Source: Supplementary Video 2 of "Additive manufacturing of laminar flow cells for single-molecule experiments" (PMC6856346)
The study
The authors 3D-print transparent flow cells, glue them to glass coverslips, and test whether they suit single-molecule work with optical tweezers and light microscopy.

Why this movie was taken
It is a test of the single-channel flow cell in fluorescence. There are no cells; the sample is purified DNA, a PCR fragment of phage lambda DNA. One end is tied to the coverslip by biotin-streptavidin, the other to an anti-digoxigenin-coated polystyrene bead about 0.9 µm wide, which is held and steered with an infrared (1064 nm) optical trap. The DNA is stained with the intercalating dye YOYO, excited at 488 nm. Single greyscale panel, from an EMCCD camera through a 60x objective. No clock or scale bar is printed; the frame interval and playback speed are not stated. The original camera scale was 112 nm per pixel, but the movie may have been resized. The paper does not identify the other bright spots in the field.

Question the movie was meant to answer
What can be seen of a single stained DNA molecule and its bead in this flow cell while the bead is manipulated with the trap?

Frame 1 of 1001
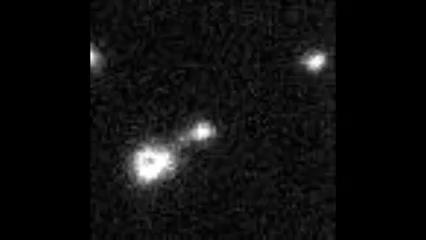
The system is a single duplex DNA molecule, a PCR fragment of phage lambda DNA, held between a biotin-streptavidin anchor on the coverslip and an anti-digoxigenin-coated bead in an optical trap. YOYO slips between the base pairs and fluoresces strongly only when bound, so its signal reports where DNA lies; from other work, it also lengthens the duplex. Slack DNA behaves as an entropic spring: thermal motion crumples it into a coil, and moving the bead from the anchor straightens it, with resistance rising steeply near full contour length. Steering the bead should show whether a stained tether links it to a fixed point, and whether it extends and swings with the bead.

At the start, the largest, brightest body is most likely the bead, probably carrying many stained DNA molecules or free dye; its dim centre fits a labelled shell, though defocus could produce the same look. A faint streak runs from it toward a compact bright spot a short distance away, consistent with partly extended DNA reaching its anchor. That spot could be coiled DNA at the attachment site or a separate object, and one frame cannot establish a connection or tension. Two other spots are probably surface-bound DNA or debris, and may serve as fixed references.

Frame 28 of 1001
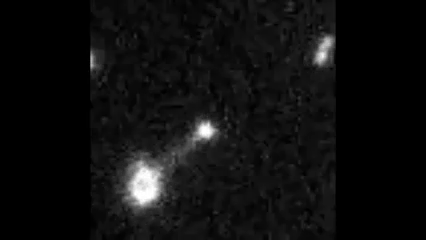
The trapped bead draws away from the anchor, and the DNA between them lengthens and swings to keep pointing at it. The bead-to-spot distance grows by roughly a third, mostly in the later part of the interval, while the spot only wobbles about its place. A stained strand joins the two throughout, which strengthens the tether reading, though it does not prove that only one molecule is involved.

As the ends separate, the strand becomes fainter and more diffuse, probably because the same dyed base pairs spread over more length and still fluctuate sideways; defocus or bleaching could contribute. It is therefore probably below full extension. The bead's bright lobe facing the strand is less distinct by the end, perhaps because slack DNA there was drawn out.

The anchor spot flickers between round and elongated, as a loose coil would. The distant spot near the field edge also shifts and stretches repeatedly, so it is a poor fixed reference, and is probably another DNA coil tethered to the glass.

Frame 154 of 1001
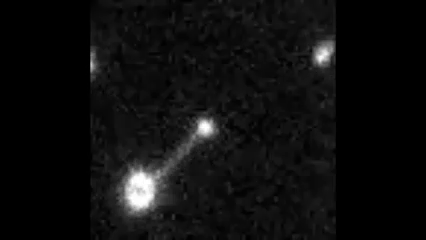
The bead moves a little farther from its anchor, holds near that reach, then starts back before the interval ends, while the DNA between them stays linked and extended. Measured to the anchor spot's usual place, extension rises by roughly a sixth, mostly in the first third, then loses about half of that gain in the last twenty or so frames as the bead begins to swing round. The strand is narrower and dimmer along its length than before, as expected when some tension spreads the same dyed base pairs over more length; better focus could contribute. It does not stay straight, however: it arches strongly once while the bead is near its greatest reach, so tension is still too low to suppress thermal bending.

The bead's lobe returns as a knob off to one side of the strand, shifts to the strand-facing side, swells, then disappears, while the tether stays extended. My earlier idea that slack had been drawn out of the tether is therefore weakened: this is more likely another DNA coil attached to the bead, fluctuating or carried round by bead rotation.

The anchor spot also remains bright, and during that arch it throws a tail away from the bead. A coil in series with an extended strand should unravel toward the bead, so it may be extra DNA outside the load path.

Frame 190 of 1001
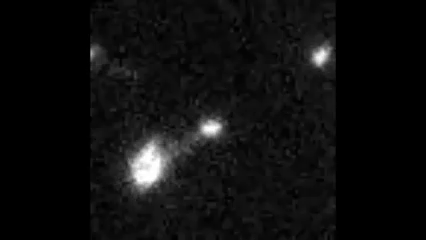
The bead keeps heading back toward its anchor while also swinging round it, and the DNA goes slack again. By the end, bead and anchor spot are about a fifth closer. Most of the shortening, and nearly all of a swing of roughly 10 degrees, falls in the first two-thirds. The strand keeps pointing from the bead to the spot, but it bows and kinks instead of running straight, and ends as a faint, broad smear. This is what an entropic spring should do: with less tension, thermal motion bends the duplex sideways and spreads its dyed base pairs, although defocus could add to the blur. The reversal supports the view that the bead's pull had narrowed the strand before.

The anchor spot briefly throws out a tail on the side away from the bead, then becomes compact again. DNA under the bead's pull should not point that way, so this strengthens the idea of extra DNA outside the load path, possibly a second molecule tied nearby. The bead's lobe also comes and goes, probably a fluctuating coil, though returning slack could now contribute.

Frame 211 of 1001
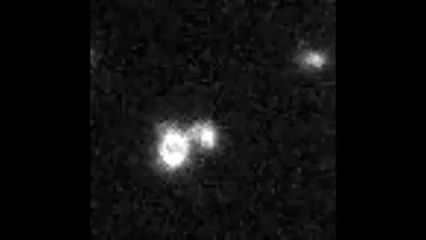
The bead keeps moving toward its anchor, and the DNA between them collapses further into slack. The bead comes in almost straight along the tether's line at a fairly steady pace, and its distance from the anchor falls by nearly half. The strand shortens and brightens, as expected when the same dyed base pairs crowd into less length. It ends as an arch rather than a direct line, so very little tension probably remains and thermal motion can bend the duplex freely.

The strand looked narrower again soon after the interval began, although the ends were already closer, so the earlier broad smear was probably a passing fluctuation or defocus, not simply lower tension.

The anchor spot becomes broader, shifts to one side of that line and merges with the strand, perhaps because slack now gathers there alongside any extra DNA. The bead's lobe repeatedly appears on sides not facing the tether, supporting a separate DNA coil on the bead.

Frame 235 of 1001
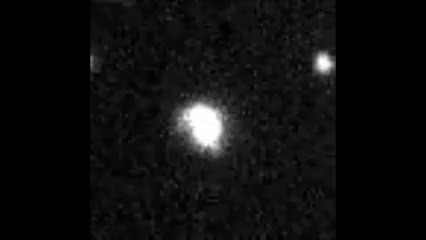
The bead moves onto its anchor and the tether loses its last visible extension, so the two ends of the DNA now nearly coincide in projection. The bead closes the gap slowly at first and faster in the second half, while the anchor spot stays roughly in place until the bead's glow swallows it; the bead came to the anchor, rather than the anchor coming loose and being reeled in. With almost no sideways pull left, the duplex probably relaxes into a random coil, although it may still span the unseen height between glass and bead.

The bead's dim centre fills in as the bodies merge, probably because DNA signal from the anchor now overlaps the bead, though detector saturation or a focus change could also do this. Bulges still come and go, including on the side away from the anchor before full overlap, which fits the separate bead-bound coil.

Overlap hides the connection, so only renewed separation can show whether the tether is intact.

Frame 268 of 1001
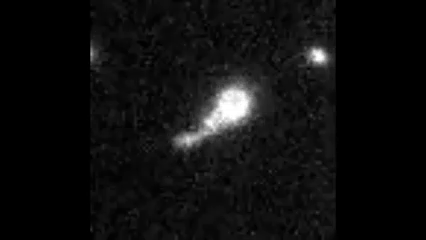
The bead leaves its anchor, and the DNA reappears as a stained strand trailing back toward where they had overlapped. A passing overlap of bead and anchor DNA probably explains the filled centre, because the bead's dim middle returns early, beside a bright mass that stays behind. That mass is probably slack tether plus the extra DNA. It first remains pressed against the bead, then stretches into a lobe and finally a thin strand, as the bead moves slowly at first and faster later. The renewed link suggests that the tether survived, but trailing DNA on a detached bead could look similar for now.

The strand is bent and uneven, with a bright knot near the bead, so tension is probably still low. Its outer end shoots away from the bead late on, faster than the bead itself moves, and shows no compact anchor spot. Slack DNA or the extra coil may have swung outward there, leaving the true attachment point uncertain.

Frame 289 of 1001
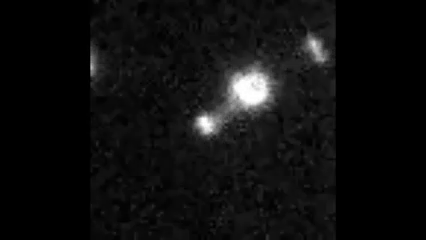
The tether passes the test set by the overlap: the bead pulls away again while a compact DNA spot stays behind, with a stained strand joining them. The bead hardly moves at first, then draws off faster in the second half, and the bead-to-spot distance ends roughly a third greater than early in the interval. The spot only wobbles about one place, so trailing DNA on a detached bead is now unlikely.

The outward-reaching end of the last note quickly recoils into this spot. It was therefore probably a brief excursion of extra or slack DNA, not the attachment point.

The short, bright stalk thins into a faint arc and ends as a diffuse band, as expected when slack is paid out and the same dyed base pairs spread over more length. The bow and blur suggest that tension is still low, though defocus could add to the blur. The spot stays bright and compact while the strand lengthens, which again favours extra DNA outside the load path.

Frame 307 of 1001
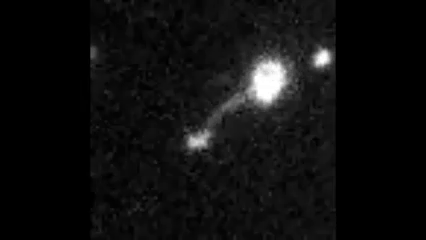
The bead continues to draw away, and the tether changes from a short, diffuse band into a longer, narrower strand, so the slack is probably being taken up and sideways thermal bending reduced. The bead-to-spot distance ends a little over half greater, with most of the lasting gain late. The strand still arches at the end, so tension is probably modest; sharper focus could also help narrow it.

Only about half of the gain comes from the bead. The spot supplies the rest by shifting away from it, unevenly and against the tether's pull, while changing from round to elongated. Late on, it hangs at an angle from the strand's end, which lies near the spot's earlier position. The spot is therefore probably a mobile DNA coil beside the anchor, and its centre is a poor measure of tether extension.

The bead's strand-facing lobe appears briefly, then fades; later bulges lie off the tether's line, again favouring separate bead-bound DNA.

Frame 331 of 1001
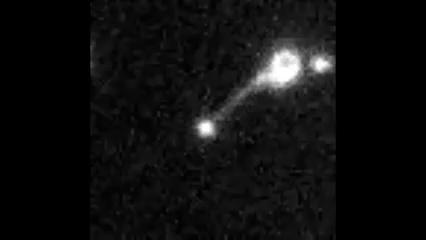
The bead keeps drawing away at a fairly steady pace, and the tether loses its arch to become a straighter strand by about two-thirds of the way through, so tension is probably rising and taking up thermal bends. The bead-to-spot distance grows only about a tenth, because the spot shifts back toward the bead. It now sits where the strand's end lay before, so the spot's outward shift was an excursion of a loose coil and the true tether lengthened more, by roughly a quarter.

The spot stretches along the strand, becomes round, then briefly elongates across the strand before compacting again. Tether tension would not favour that crosswise shape, which supports free DNA beside the anchor.

The bead's bulge moves round to face the strand and ends as a tapering root. Rising tension may have rotated the bead until its attachment faced the anchor, although the separate bead-bound coil could simply overlap the strand there. The bead nears the distant spot, but no strand visibly links them.

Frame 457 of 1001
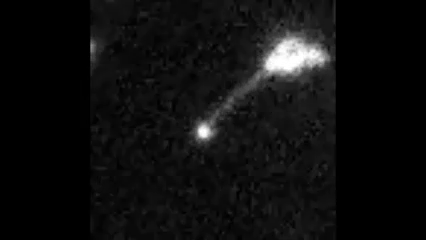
The bead creeps a little farther from its anchor and then nearly stops, and the tether stays intact and extended. Measured to the probable pinned point, extension grows by roughly an eighth, mostly in the first third. The strand is narrow but keeps bowing and straightening while the bead barely moves, so the DNA is probably under modest tension, still loose enough for thermal bending and short of full contour length.

The anchor spot is mostly compact, but late in the interval it opens into a hook that reaches well past the strand's end, away from the bead, then gathers again. The bead's pull should not send DNA that way, so this favours a loose coil beside the anchor.

The distant spot, now next to the bead, changes most. It stretches into a tilted streak, compacts, and several times spreads until its signal merges with the bead's, including at the end. It comes clear again between these mergers, although the bead hardly moves. This fits a flexible, surface-tethered DNA coil that overlaps or briefly touches the bead. A free digoxigenin end bound to the bead's antibodies is possible, but the repeated separations argue against lasting capture.

The bead also regains a broad, strand-facing shoulder while the tether hardly shortens, so this is again probably separate bead-bound DNA rather than slack.

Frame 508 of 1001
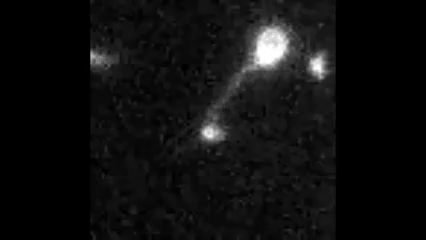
The bead swings round its anchor, carrying the DNA through roughly 10 degrees, and the tether stays linked but loosens slightly. The bead moves little at first and faster in the second half. The bead-to-spot distance stays near its starting value until the end, then finishes about a tenth shorter, partly because the anchor spot spreads and shifts; true tether shortening is only about a twentieth. The strand alternates between arched, broad and narrow forms, then ends faint and kinked near the bead, so tension is still probably too low to suppress thermal bending.

The retreat also tests the distant spot. During the first half it comes clear of the bead and merges with it again several times, then stays near its original place as the gap widens, with no strand between them. The mergers were therefore probably overlap, perhaps with brief contact, rather than stable digoxigenin binding. Its repeated reshaping continues to suggest surface-tethered DNA.

The bead's strand-facing shoulder fades while the tether hardly changes length, again favouring separate bead-bound DNA.

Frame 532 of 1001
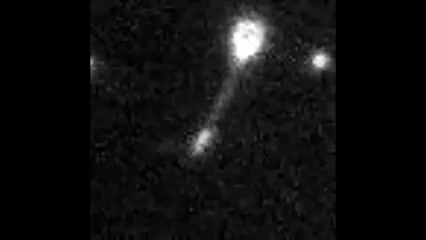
The bead keeps swinging round its anchor at a fairly steady pace, and the DNA pivots with it through roughly 10 degrees at nearly constant extension. The strand points to the same small region throughout, as expected for a tether fixed at one end. The bead-to-spot distance ends slightly larger, but it rises and falls as the spot shifts; the bead itself comes no farther from the anchor region. The strand bows midway and is straighter but still diffuse at the end, so tension is probably still modest, with the change in shape reflecting thermal bending.

The anchor spot repeatedly reaches away from the bead, compacts, then ends elongated beyond the strand's end. Tether tension would not push DNA outward, which again favours extra DNA beside the anchor.

The bead's bright side keeps facing the anchor and ends as a taper into the strand, so some of this signal may be tether root, not only separate bead-bound DNA. The distant spot relaxes from a streak to a round spot without following the bead, further weakening the binding idea.

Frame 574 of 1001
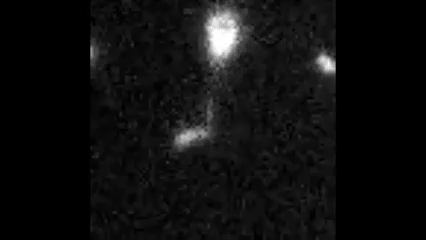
The bead carries the tether a further 15 degrees or so round its anchor at a fairly steady pace, with little change in extension, while DNA at the anchor opens out sideways. The anchor spot stays mostly compact until late, then curves into a hook and ends as a short streak meeting the strand at a sharp corner. That corner lies close to where the strand ended before. Tension would straighten a bend in free DNA, so the corner is probably the pinned point, and the streak is the clearest sign yet of extra DNA outside the load path. A second molecule tied nearby is likely, although the tether itself could be stuck to the glass there.

The distant spot stretches in a different direction, favouring independent thermal motion over a shared flow.

The strand fades near the bead, but a faint haze still bridges the gap. Fluctuation, DNA rising out of focus or bleaching could explain this; breakage is not shown. A knob appears briefly on the bead, off the tether line, again fitting separate bead-bound DNA.

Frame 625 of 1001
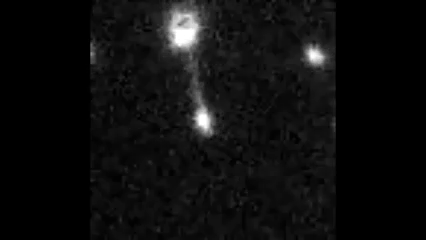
The bead carries the DNA a further 20 degrees or so round its anchor, in two bouts with a near pause between them, and the tether becomes visible along its whole length again. A continuous strand replaces the gap near the bead, so the tether had not broken; that fading was probably DNA fluctuating or out of focus rather than lasting bleaching.

The sideways streak at the anchor collapses into a compact spot early on. DNA stuck firmly to the glass should not recoil so readily, which favours a mobile extra coil. This coil keeps shifting: later it sits beside the strand's end, then finishes bright and elongated along the strand's base, with its far tip near the earlier corner. The bead-to-spot distance therefore falls by roughly a seventh, although the bead is no closer to that probable pinned point. The strand straightens, bows and broadens, then narrows with a slight curve, so tension probably remains modest.

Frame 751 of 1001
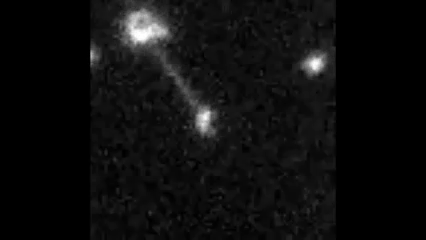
The bead swings the tether a further 20 degrees or so round its anchor and draws it out, mostly in the first third. Measured to the probable pinned point, extension rises by about a sixth, eases back by about half of that gain as the bead drifts slightly inward, then recovers to the same reach by the end. The DNA is broad and kinked just after the fast move, then mostly straighter and narrower despite passing blurs, so tension has probably risen somewhat without fully suppressing thermal bending.

The anchor coil rearranges throughout: it lengthens along the strand's base, loosens and dims, then gathers more than once into a bright sideways streak that meets a straight strand at a corner, as in an earlier note. It later compacts, and ends elongated at the strand's base. The returning brightness argues against bleaching as the cause of its dimming; the coil probably spread or left focus. Large rearrangement beside a straight tether strengthens the case for extra DNA outside the load path.

The bead's signal falls while the DNA at the anchor shows no matching decline, so uneven illumination toward the field edge, or a change in bead height, is more likely than bleaching of all the DNA. The bead's lobe appears beside the tether root, disappears and returns off the tether line, again fitting separate bead-bound DNA.

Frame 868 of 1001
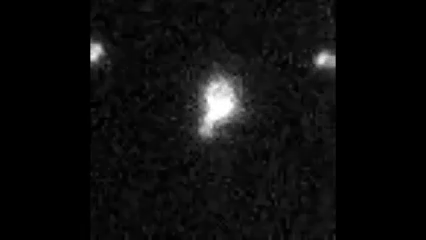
The bead heads back toward its anchor and the tether goes slack again, losing roughly two-thirds of its extension measured to the probable pinned point. The bead barely moves at first, then approaches slowly, and about twice as fast in the second half, when most of the swing round the anchor also occurs. The strand stays fairly straight through the first modest shortening, then becomes kinked and faint near the bead, and later a short, broader and brighter stub. Low tension probably lets the duplex crumple, packing its dyed base pairs into less length.

The anchor coil forms its sideways streak and corner more than once, compacting between, so this shape recurs beside the same point. As the bead closes in, the coil flickers between a diffuse cloud and a compact spot at the stub's end, staying at the same place. This is how a loose coil with almost no tension on it should fluctuate, with slack tether probably adding to the cloud.

Knobs meanwhile appear and vanish on the bead off the tether's line, again fitting separate bead-bound DNA. By the end a bright mass fills the bead's anchor-facing side, with a short tail ending near the pinned point. The tether probably remains attached, but overlap now hides its route, and the tail could instead be extra DNA.

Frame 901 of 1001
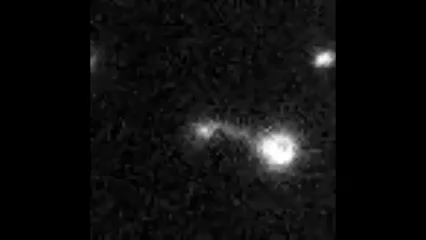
The bead swings most of the way round a quarter turn about its anchor, then draws away, and the tether proves intact. Until about a third of the way through, the bead-to-anchor distance hardly changes; it then rises steadily and ends nearly doubled. The compact anchor spot re-emerges at its old place, linked to the bead first by a short, bright bridge and later by a thinner, fainter strand. The earlier tail was therefore probably DNA at the anchor, not a strand trailing from a freed bead.

The bright mass on the bead's anchor-facing side tapers into the strand and shrinks as the strand lengthens. That timing suggests that much of it was slack tether being paid out, although the separate bead-bound coil could add signal.

At the end the strand still arches and meets the dimmer, spread anchor spot at a bend. Tension is probably low, with extra DNA beside the pinned point loosening again; defocus could add to the dimming.

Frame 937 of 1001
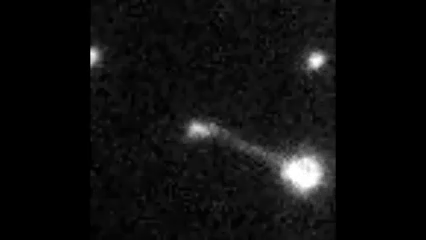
The bead keeps drawing away from its anchor at a fairly steady overall pace, with little swing, and the tether pays out its slack. Measured to the probable pinned point, extension ends roughly two-fifths greater. The strand does not tighten smoothly: it arches about a third of the way through, broadens into a diffuse band, runs nearly straight, then arches again, and is still bent just before the almost straight line of the last frame. Tension is probably rising as slack is used up, but thermal bending still dominates the shape, and the final straightness may be a passing fluctuation.

The bead's anchor-facing mass swells, vanishes, then returns larger before shrinking, although the tether keeps lengthening. This weakens my last note's idea that much of it was slack being paid out; separate bead-bound DNA fits better.

The anchor coil compacts, hooks, spreads dimly, then ends bright and stretched beyond the strand's base, away from the bead. Its recovery argues against bleaching as the cause of the dimming, and its outward reach again suggests extra DNA outside the load path.

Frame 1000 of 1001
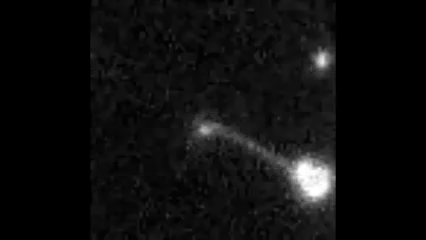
The bead draws the tether out by roughly another tenth, measured to the probable pinned point, then almost stops; most of the gain comes in the first half. The DNA stays linked and mostly straight, but it alternates between narrow and diffuse and ends gently arched near its base. Tension is therefore probably modest, with thermal bending still present short of full contour length.

The anchor coil keeps rearranging while the bead barely moves: it compacts, reaches away from the bead, swings into a sideways streak, gathers again, then turns faint and hazy in the last few frames. The strand again meets the streak at a corner near the pinned point, strengthening the case for extra DNA outside the load path. The final dimness is sudden, with the coil bright only a few frames before, so the coil probably spread or left focus; steady bleaching would not act so abruptly.

The bead's lobe faces the strand, shifts off its line, then returns, fitting separate bead-bound DNA. The movie thus ends with a tether that survived stretching, swinging and slackening, although it cannot count molecules or measure force.

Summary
A stained DNA duplex links a trapped bead to the coverslip and acts as an entropic spring: thermal motion crumples it when slack, and pulling extends it. YOYO shows where the DNA lies. Times are frame numbers, because no clock is given. The bead first draws away from its anchor (frames 1 to about 130), and the strand lengthens and narrows. It then returns (about 140-235); the strand bows, shortens and brightens until bead and anchor overlap. The bead leaves toward another side (235-457), and the strand reappears and lengthens, linked to a spot that stays behind. From 457 to 751 the bead swings round this point, carrying the tether at broadly similar extension, with some later lengthening. It comes back close (751-868), swings further round, and draws the tether out again (868-1000). The strand survives every manoeuvre. It becomes narrower and dimmer per unit length as it is extended, yet it still bows at its longest reach, which suggests modest tension, probably short of full contour length. A mobile DNA mass persists beside the anchor, fluctuating between compact, streaked and hazy forms.

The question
The movie answers the question partly. It clearly shows a stained strand joining the steered bead to a nearly fixed point: the strand lengthens (frames 1-130, 289-415), slackens (140-235, 771-868), pivots with the bead (457-751) and reappears after overlap (268-307, 868-901). Between about 280 and 760, strands seen from many directions point back to one small region beside the anchor spot, as expected for a single pinned end. Its bending and the bead's dim centre are also visible, so the flow cell supports fluorescence imaging during trapping. The movie does not show that only one molecule is present, because intensity is uncalibrated and extra DNA probably lies at both ends. Tension is inferred from shape, not measured. Bead and strand look dimmer near one edge of the field (about 650-800) and the bead recovers later, probably from uneven illumination or height. The printed material's effect on image quality cannot be judged without a comparison cell.

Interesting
1. The anchor spot stays bright beside an extended strand (frame 457), reaches away from the bead (141, 443) and forms sideways streaks (574, 697, 989). Its total signal shows no lasting decline from about frame 290 on, so its brief dimmings are probably spreading or defocus. This could be a second molecule tied nearby, outside the load path; I am fairly confident of extra DNA, less so of its origin. Diluting the DNA and comparing calibrated intensity with single molecules would test this.

2. The bead's bright lobes change position and size while tether length hardly changes (107-141, 508, 937-1000). Extra bead-bound DNA is likely, but bead rotation could contribute. Lower DNA-to-bead ratios, DNase, and beads carrying a separate orientation mark would distinguish these.

3. The distant spot repeatedly changes shape. It merges with the bead and separates several times (about 409-481), then does not follow it (from about 493). It is probably surface-tethered DNA, with moderate confidence. DNase should remove it, and controlled flow should stretch it downstream. Whether a free digoxigenin end can bind the bead could be tested by holding bead and spot together, with and without blocking antibody.

